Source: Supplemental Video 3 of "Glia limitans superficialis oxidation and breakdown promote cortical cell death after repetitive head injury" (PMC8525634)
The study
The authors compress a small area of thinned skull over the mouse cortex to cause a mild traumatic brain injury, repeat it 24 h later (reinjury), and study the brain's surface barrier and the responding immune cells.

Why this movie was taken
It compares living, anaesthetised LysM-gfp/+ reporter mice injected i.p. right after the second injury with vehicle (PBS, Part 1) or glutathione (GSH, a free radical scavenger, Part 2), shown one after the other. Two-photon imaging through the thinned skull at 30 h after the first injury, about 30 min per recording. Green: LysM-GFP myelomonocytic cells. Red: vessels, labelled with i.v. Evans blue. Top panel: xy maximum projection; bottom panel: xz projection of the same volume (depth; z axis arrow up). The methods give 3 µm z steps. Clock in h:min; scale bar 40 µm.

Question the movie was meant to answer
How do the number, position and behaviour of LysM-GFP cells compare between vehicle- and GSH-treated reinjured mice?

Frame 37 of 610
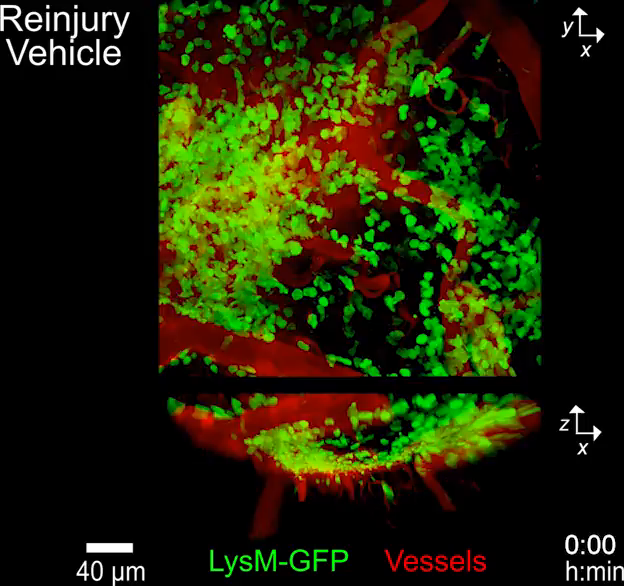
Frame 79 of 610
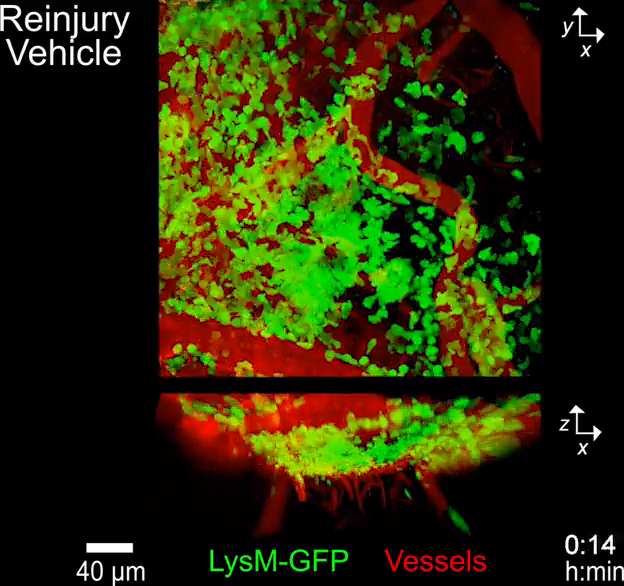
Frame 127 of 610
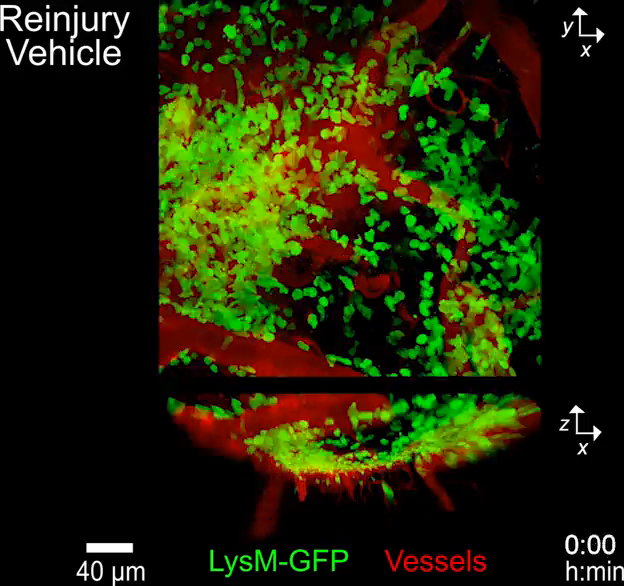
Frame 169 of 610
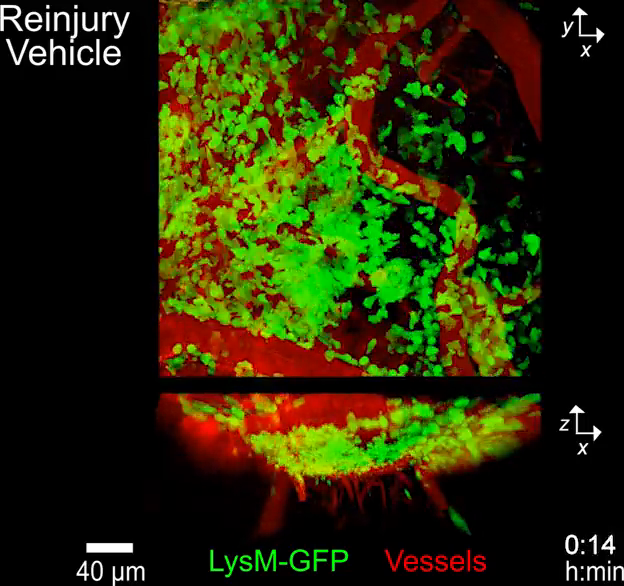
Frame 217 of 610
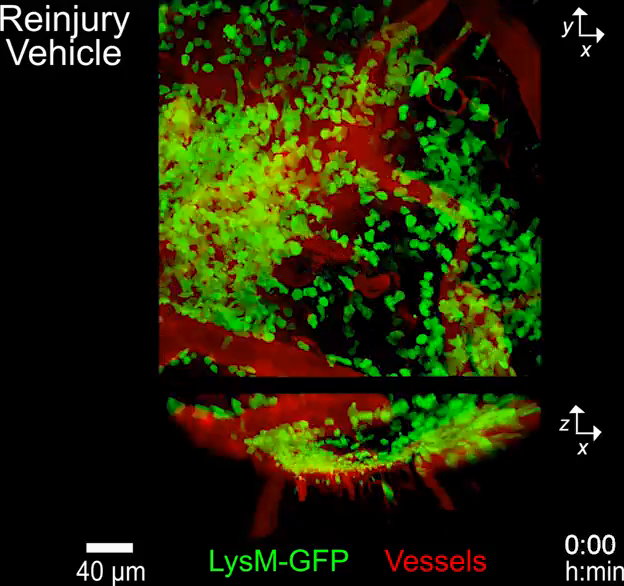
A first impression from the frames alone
Neighbouring aggregates lose synchrony: one opens while the branch-angle focus persists and tightens. Seen: both sites are crowded at 0:14. The gap aggregate separates by about 0:20-0:22, but the branch angle packs most tightly at 0:26 and is still occupied at 0:28. Established: swarms in other tissues can be self-limiting through receptor desensitisation. Inference: a field-wide stop signal would not easily spare a focus about 100 µm away. A local persistent cue, adhesion at the vessel junction or a later independent trigger is therefore needed.

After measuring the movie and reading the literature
Neighbouring immune-cell clumps form and dissolve out of step
In one twice-injured mouse, nine dense clumps of immune cells in the brain's covering reached their peaks at different times over half an hour, and one beside a vessel fork stayed crowded on and off while the largest nearby clump opened.

What could not be tested comes first. The movie gives only projections every 2 min, so 3D density, cell exchange between clumps and any mechanism remain untested, and no simulated null for random crowding was run.

What is seen is one field in one vehicle-treated, reinjured mouse, where LysM-GFP cells gather into dense clumps that dissolve within minutes. An unguided search finds nine such foci; 31 of 36 pairs peak at least 4 min apart, and 11 of 15 pairs within 120 µm do so. The largest, in the gap, reaches about 2,350 µm² at 0:14, 576 at 0:20 and 47 at 0:28. About 100 µm away, the fork focus holds no packed patch until 0:08 and is still packed at 0:26-0:28. Green is flat to 0:26, deep vessels stay level and the loops agree, so fading, drift and encoding are poor explanations; 0:28 itself is dimmer and shifted.

Several measurements went against the first reader's wording. The fork does not steadily tighten: it loosens at 0:24 and repacks at 0:26. In fixed boxes it peaks at 0:26, but with a 30 µm window the peak is 0:22. The brightness gain from 0:20 to 0:26 is modest. Fork and gap rose together early, r = 0.74, and the three gap foci are nearly in step. The fork is also not unique: 4 of 9 foci gain packed area from 0:14 to 0:26, and the left arm dissolves and reforms.

A single synchronous field-wide stop signal is therefore disfavoured, as the reader argued. It does not follow that adhesion or a junction cue is needed: separate starting times and local self-limitation suffice. The fork is a real vessel branch and one of only two foci that do not fall below half their peak, so a special niche stays possible, but from one fork it is a guess. Overlap in depth is also open.

Repetition is poor: GSH shows one main focus that forms and dissolves; IgG is too dense; single injury has one tiny patch.

The source figures of LysM-GFP cells (Figs 3, 4, S5) are stills and counts, and the passages read do not describe clump dynamics. Transient clusters with cells re-routing between them, and clusters that dissipate and re-form, are already in print. What is left as new is the setting and the count.

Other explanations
1. The vessel fork is a privileged persistent niche (adhesion, perivascular trapping, extravasation hotspot): 15%. For: the fork is a real vessel branch, the fork is one of only 2 of 9 foci that do not fall below half their peak, cells coat the arm late, and in the single-injury mouse a small perivascular patch stays put (17-149 µm² at steps 5-14). Against: no packed patch before 0:08, loosening at 0:20 and 0:24, the largest focus lies in the open gap, and the record ends at 0:28. n = 1 fork. Needed test (3D tracking or integrin block in this field) cannot be run. The anti-LFA-1/VLA-4 part of the other movie has too few cells to ask.

2. Overlap of cells at different depths as the main cause at the fork: 10%. Cannot be excluded: the xz panel collapses all y. The 0:26 rosette's converging outlines favour packing without proving it.

3. Drift, focus, fading or encoding: under 5%. Opposite trends in one field, steady z and identical loops speak against it; 0:28 is suspect (2.4 px jump, dimmer).

4. Field-wide stop signal as sole cause: under 5%. 4 of 9 foci gain area from 0:14 to 0:26, though different thresholds per focus could disguise one.

Rivals 1 and 2 can coexist with the best explanation.

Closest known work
Nearest: PMC9038224 (review, opened). It says neutrophil migration out of clusters and re-routing to other clusters 'can be often observed under conditions of transient swarming in infected mouse tissues' (citing Chtanova 2008, Kienle and Lämmermann 2016, Kienle 2021) and describes GRK2-controlled desensitisation as a self-limit. Same: several transient clusters. Left as new: only the setting (sterile, twice-injured mouse meninges, one field) and the count of unsynchronised foci.

PMC8298094 (zebrafish tail wound, opened): clusters form and dissipate several times, each under 1 h, in 14% of larvae; persistent swarms in 50%. Same: loss and re-formation after sterile injury. Differs: species, tissue, time scale.

PMC10777075 (swarming on a chip, opened): cells inside crowded swarms often cannot be resolved by intravital imaging; differs in being in vitro.

PMC7372224 (zebrafish, opened by keyword): local damage signalling at the wound core; nothing on out-of-step neighbours in the passages read.

PMC6456621 and PMC9672103 (abstracts only, not opened): extravasation hotspots; about crossing the vessel wall, not aggregate lifetime.

Chtanova 2008 and Roth 2014 could not be reached at the ids tried: leads only.

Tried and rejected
Fading: green is flat to 0:26. Depth drift: deep vessels steady. Loop or compression noise: loops agree. Threshold choice in fixed boxes: nine settings, same order. Hand-picked sites: an unguided search gives 9 foci, mostly out of step, but moves the fork peak to 0:22, so 'tightest at 0:26' depends on the window. Steady tightening from 0:20 to 0:26: rejected, the fork dips at 0:24. Fork-gap opposition: r = 0.74 overall and only -0.33 after 0:14, 8 points. Feeding of the fork by the gap: no clear inward wave in ring profiles; the 30-50 px ring falls 121 to 112 as the core rises 144 to 199, inconclusive. Single-cell tracking was not attempted: steps too coarse for the crowding. No simulated random-crowding null was run.

